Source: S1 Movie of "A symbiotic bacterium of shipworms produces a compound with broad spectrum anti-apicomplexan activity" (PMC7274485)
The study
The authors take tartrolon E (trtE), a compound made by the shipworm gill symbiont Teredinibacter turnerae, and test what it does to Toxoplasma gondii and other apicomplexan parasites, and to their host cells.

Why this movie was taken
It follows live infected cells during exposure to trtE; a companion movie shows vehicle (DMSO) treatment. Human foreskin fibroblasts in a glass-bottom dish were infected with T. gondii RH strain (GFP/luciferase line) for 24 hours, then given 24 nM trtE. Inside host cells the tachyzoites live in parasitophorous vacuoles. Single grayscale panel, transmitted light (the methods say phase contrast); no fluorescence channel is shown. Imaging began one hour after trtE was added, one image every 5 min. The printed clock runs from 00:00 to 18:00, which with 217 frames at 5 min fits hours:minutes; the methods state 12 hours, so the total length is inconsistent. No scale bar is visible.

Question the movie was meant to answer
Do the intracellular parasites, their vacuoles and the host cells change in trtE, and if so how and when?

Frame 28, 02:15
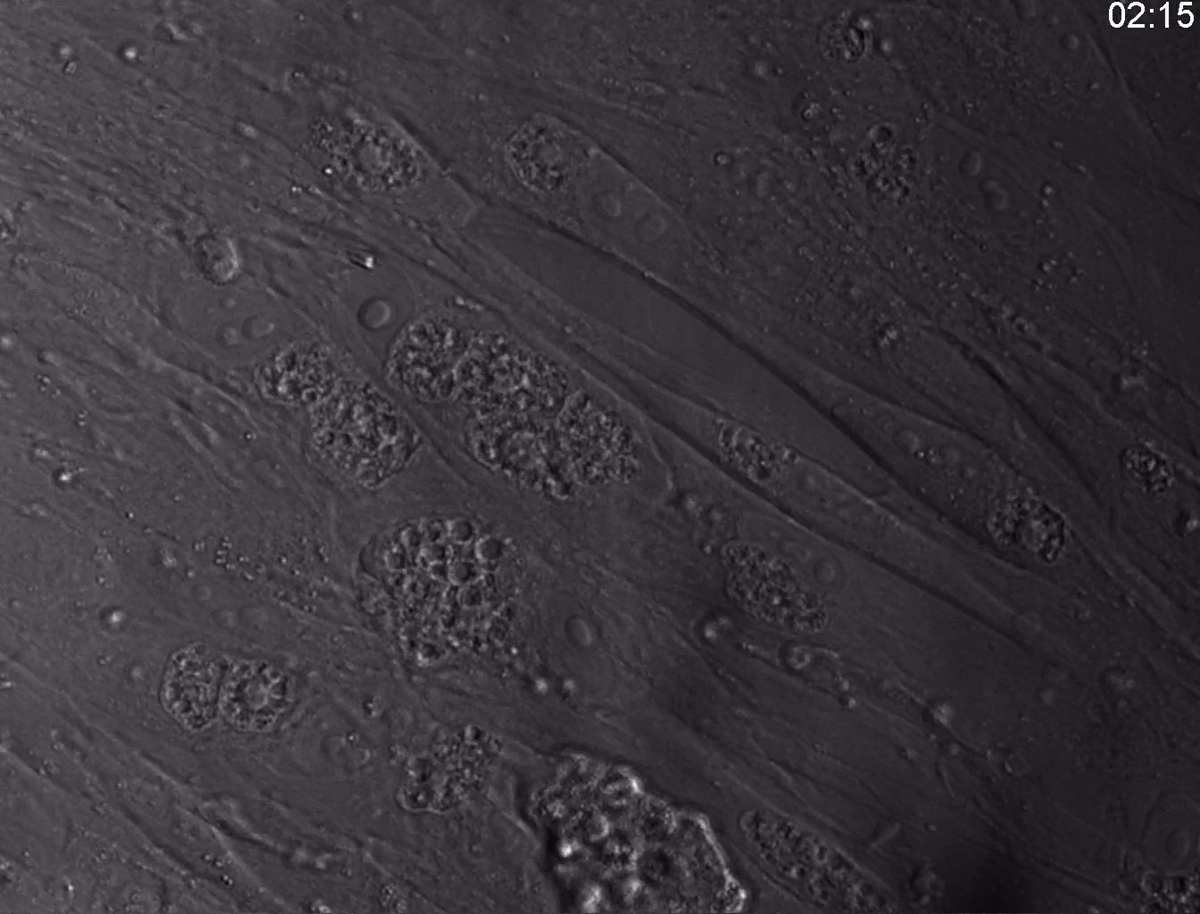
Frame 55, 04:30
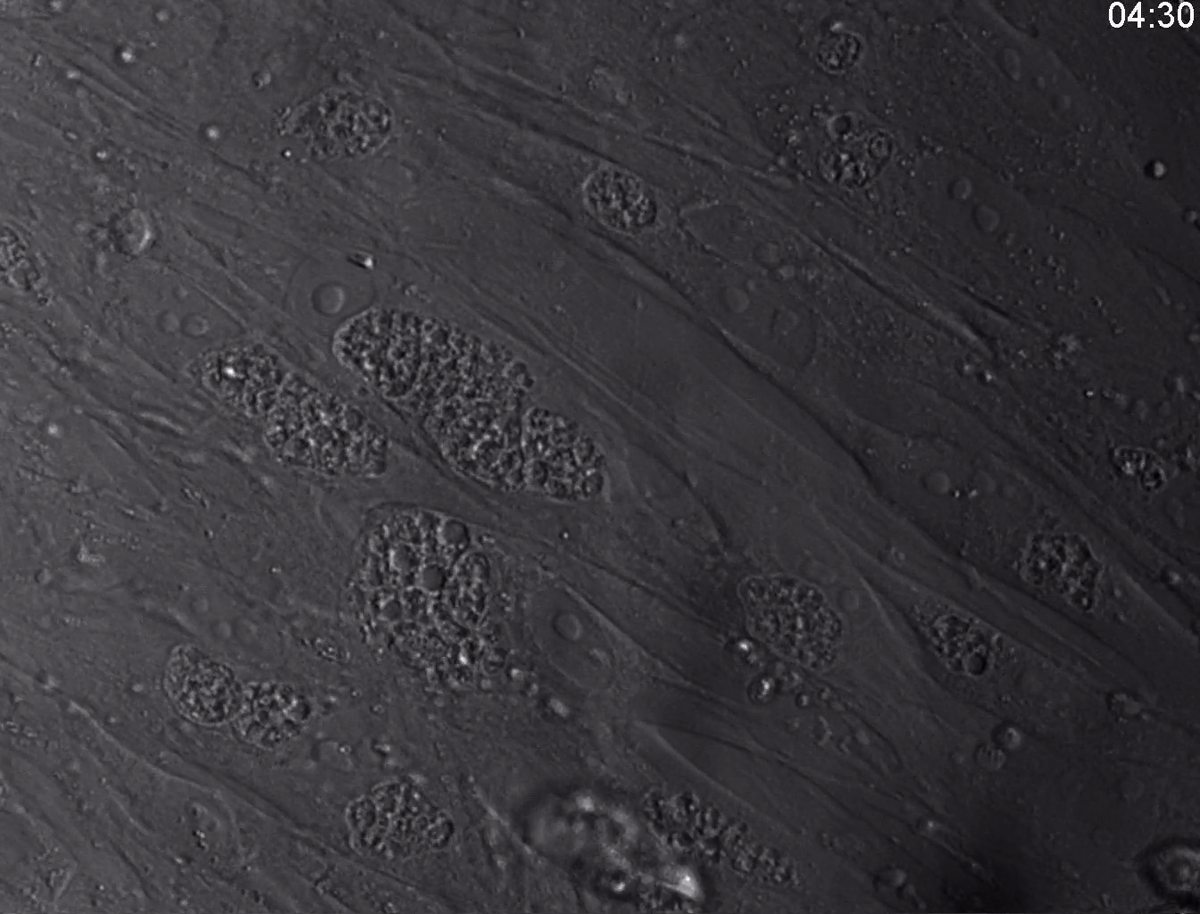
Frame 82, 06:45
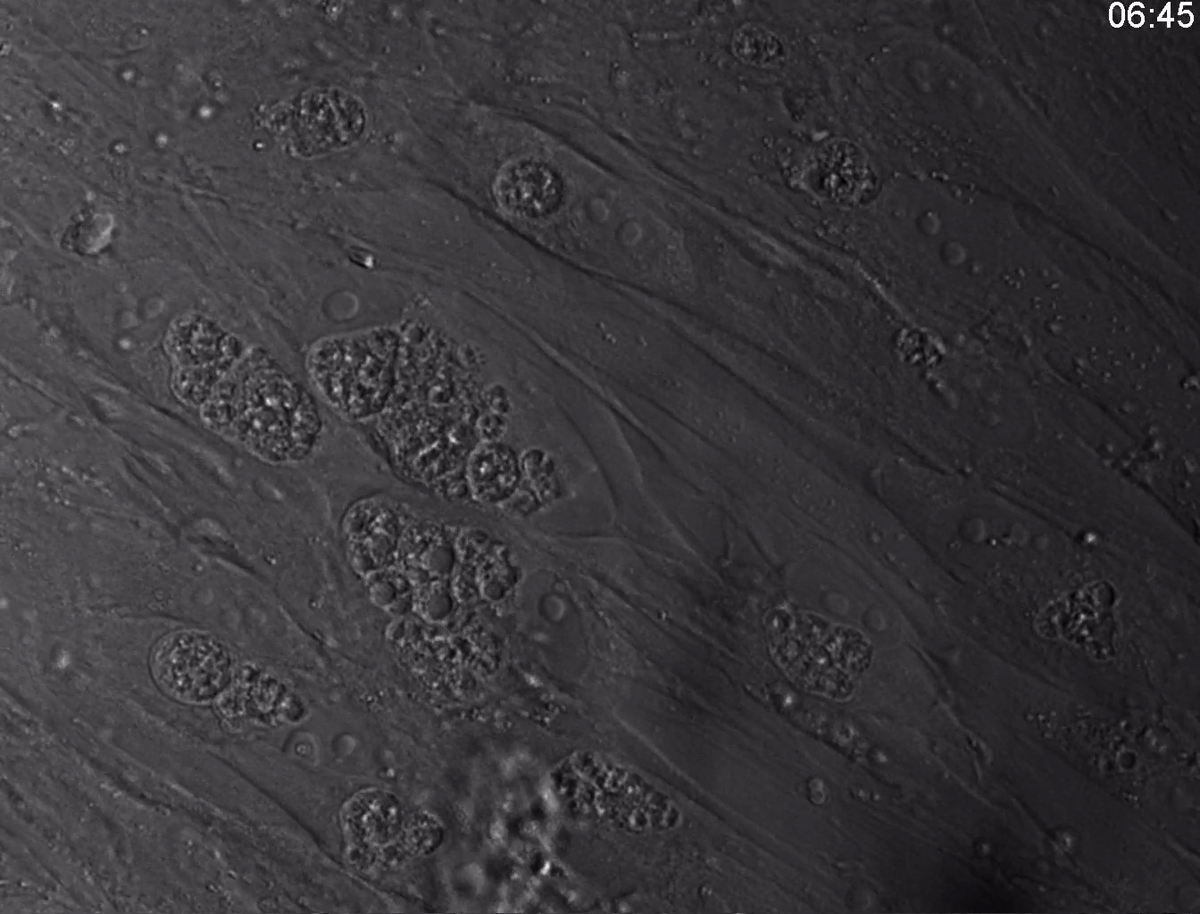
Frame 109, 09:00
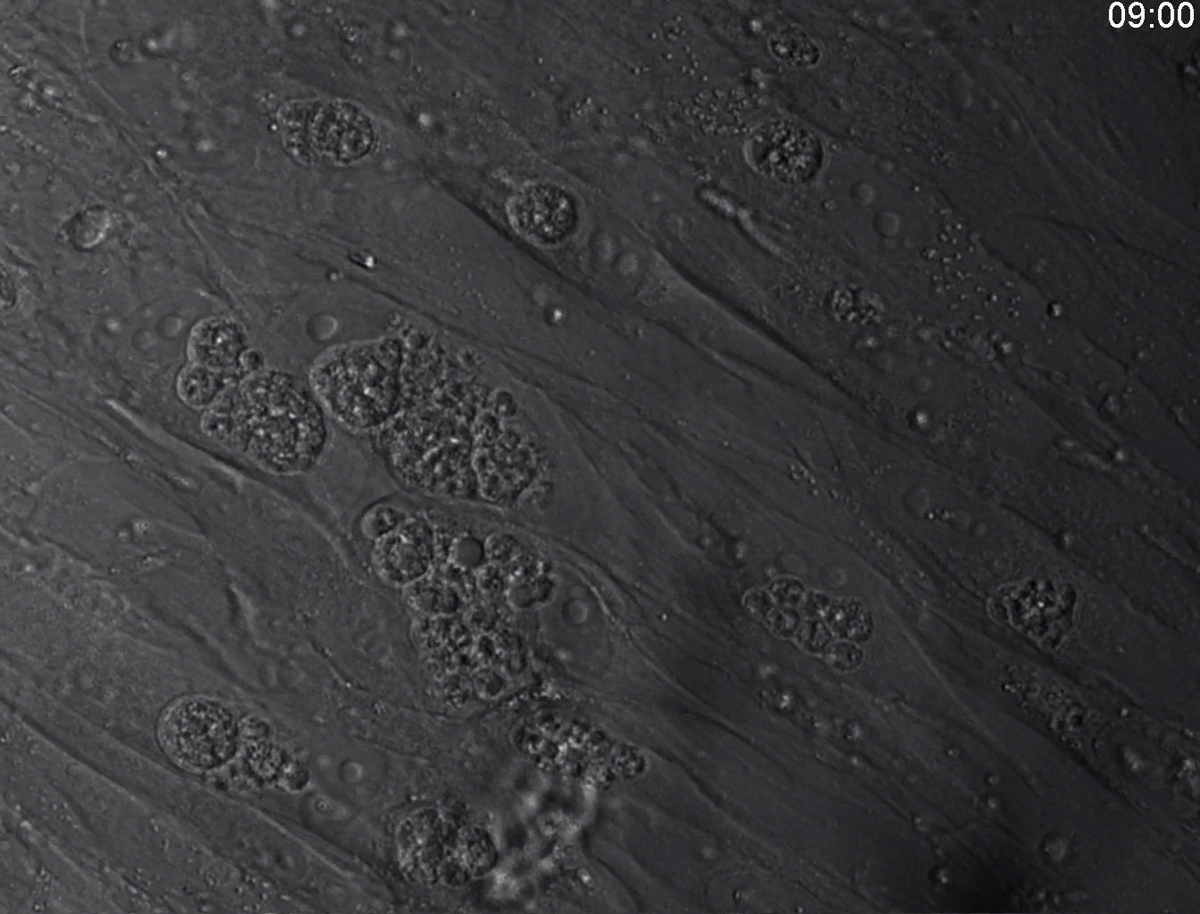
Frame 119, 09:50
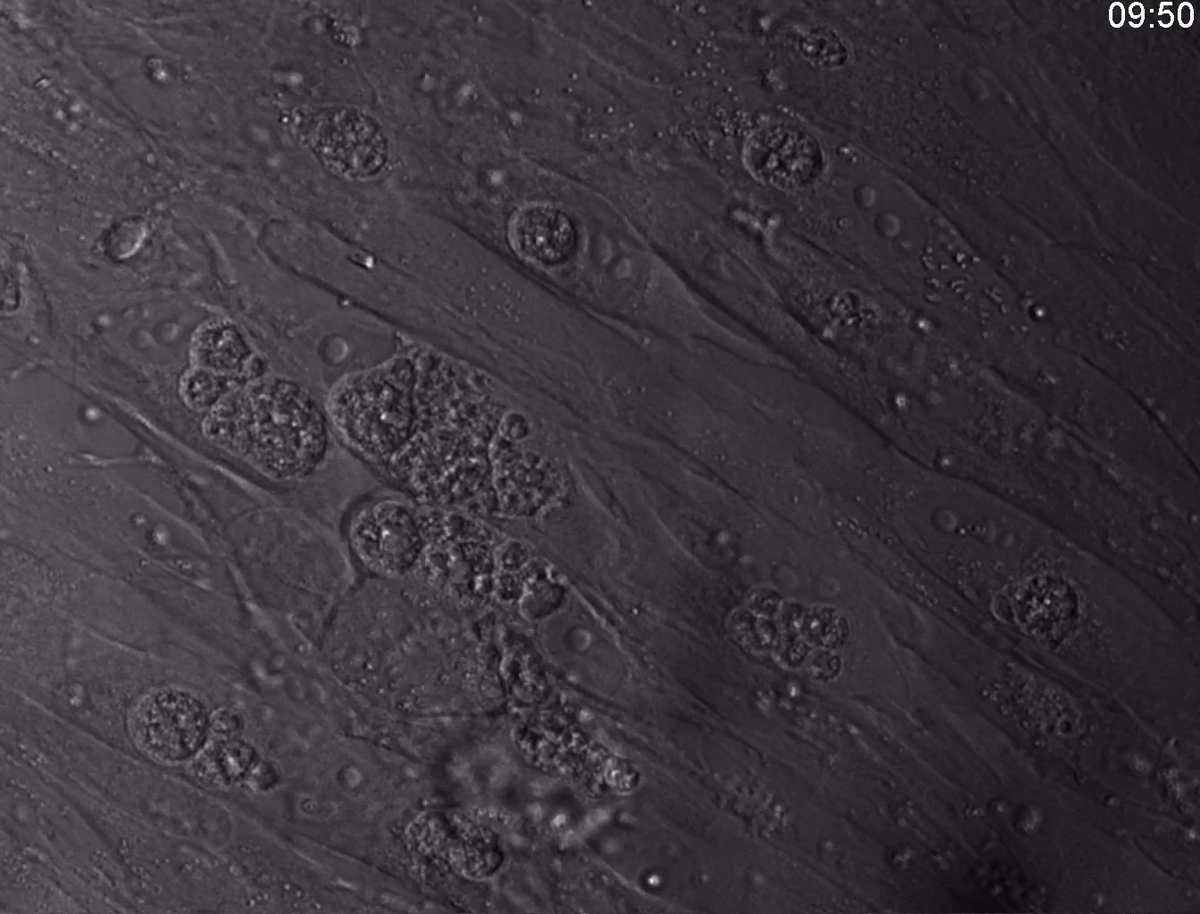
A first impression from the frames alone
Smooth spheres become fewer and larger, two come together, then vanish one after the other. Seen: several smooth round bodies line the brood's edge by about 02:00. By about 03:05-04:30 two spheres dominate. They lie apart at 04:30 and touch by 08:40. One disappears within one frame interval (08:45-08:50) and the other fades at 09:15-09:25. Independently swelling tachyzoites would be expected to stay as numerous as the parasites, so falling number with rising size is a different signature. Inference: these may be fluid compartments that coarsen by fusion and then burst or drain, rather than swollen parasites. Focus changes could hide some spheres.

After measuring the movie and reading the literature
Bubbles in dying parasites grow, then collapse
In one nest of Toxoplasma parasites exposed to the shipworm compound, two smooth round bubbles swelled gradually for about seven hours and came to touch without visibly merging; then one was lost within five minutes and the other shrank, for reasons the movie cannot show.

What the spheres contain, what bounds them and why they are lost cannot be tested in this movie: it has one plane of transmitted light and no markers. What follows is their behaviour in one brood, for 3 tracked spheres of about 5-6.

The spheres are real. Two of the three, A and B, grow from about 14 to 31-32 pixels across between frames 8 and 106, ten- to twelvefold in volume. The third, C, grows to about 20 pixels, then drops to 12 between frames 30 and 33 while apart from the others. All three shrink or vanish individually. The decline in number, for the spheres I followed, therefore comes from single losses. The 2-3 untracked early spheres could have behaved differently.

The reader proposed coarsening by fusion. The one pair that touched, A and B, stayed in contact for about 55 minutes without merging. B was then lost between frames 106 and 107, and A stayed at 31-32 pixels where uptake of B would need about 40. No step of the size expected from an equal partner is seen. Against my reading, A shows two small lasting steps (26 to 28 and 30 to 32 pixels), near the resolution of the fit but compatible with uptake of something small; B's fit fails in several stretches; and lobes of the brood appear to coalesce at 109-110. Fusion is thus unlikely as the main route for A and B, but not excluded.

A lost about 40% of its volume between frames 110 and 111 and shrank further, but was still present at 116. Neighbouring structures did not blur, although the host patch I measured was not constant. Brood disruption by 116-119 may have contributed to A's shrinkage; B's loss precedes it.

By a rough estimate each sphere peaks at five tachyzoite volumes, is featureless, and lies beside granular material in a rounded outline. I therefore favour a fluid-like vacuole in or between coalescing parasite bodies over one swollen tachyzoite. Unlabelled holes in SAG1-outlined bodies in Figs 1B and 2B fit this, but identity with the movie's spheres is inferred. The control brood showed none by eye.

The source paper reports coalescing parasites and apparent vacuole fusion. S7 Fig's images could not be displayed and S1 Fig was not opened. Parasite swelling under monensin and a swollen lysosome-like compartment are known. What is left as new is the time course in one brood. Z-stacks with parasite GFP, SAG1, a VAC marker and a fluid dye would decide.

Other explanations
1. Coarsening by fusion (the reader's idea), about 20% for A and B. For: fewer and larger; small lasting steps in A; untracked early spheres. Against: no step of the size an equal partner would give, 0 of 1 touching pair merged in about 55 min, neither B's nor C's lost volume appears in A.
2. One whole swollen tachyzoite that lyses, about 20%. For: parasite swelling is mentioned under monensin; loss within minutes fits lysis. Against: featureless, about five tachyzoite volumes (rough), lies beside granules within a larger outline.
3. Location in the parasitophorous vacuole lumen, or a host vacuole pressed between lobes: about 35% as to location. A sits between lobes; no marker decides.
4. Focus or overlap: under 10% for B and A (neighbours do not blur, the next lobe moves into B's place, A shrinks through graded sizes), higher for C and untracked spheres. Movement of a single sphere out of plane cannot be tested without z-stacks.
5. Host-cell or brood disruption as the cause of loss, about 20%. For: the brood is disrupted by 116-119, and lobes change shape at 109-110, as A begins to shrink. Against: B goes at 107, before this.

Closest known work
Nearest, opened in passages: PMC7274485 (source, same movie): coalescing parasites and fusing vacuoles; holes visible in fixed bodies. Left as new: the time course of individual spheres (gradual growth, contact without merging, loss one by one), in one brood.
PMC4792157 (opened in passages): monensin on Toxoplasma; mentions parasite swelling, mitochondrial and Golgi damage, plant-like vacuole mostly unaltered. Differs: another ionophore; no such spheres in the passages read.
PMC6553793 (opened in passages): TgCRT loss swells the lysosome-like VAC into a smooth structure visible in DIC. Differs: genetic, far smaller (about 2.6-fold of 0.43 um), no collapse.
PMC7029487 (opened): transcriptome under monensin, no morphology found.
Search summaries only: PMC6751312 (GRA17 loss, 'bubble vacuoles') and PMC3405052 (monensin and autophagy).

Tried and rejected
A gradient-only tracker was unreliable before about frame 45 and was replaced by a shading-aware circle fit checked by eye. It read A's radius as 17 px at 106 and 18 at 107-109, a hint of growth after B's loss; the better fit gives no growth. A-B fusion was tested by volume and rejected. Duplicate frames, drift and global focus were tested as causes and not supported. Not done: full census of spheres, tracking of the remaining 2-3 early spheres, automated count in the control. Searches for later tartrolon or boromycin work returned only the source paper as relevant; work outside the open collection is not excluded.

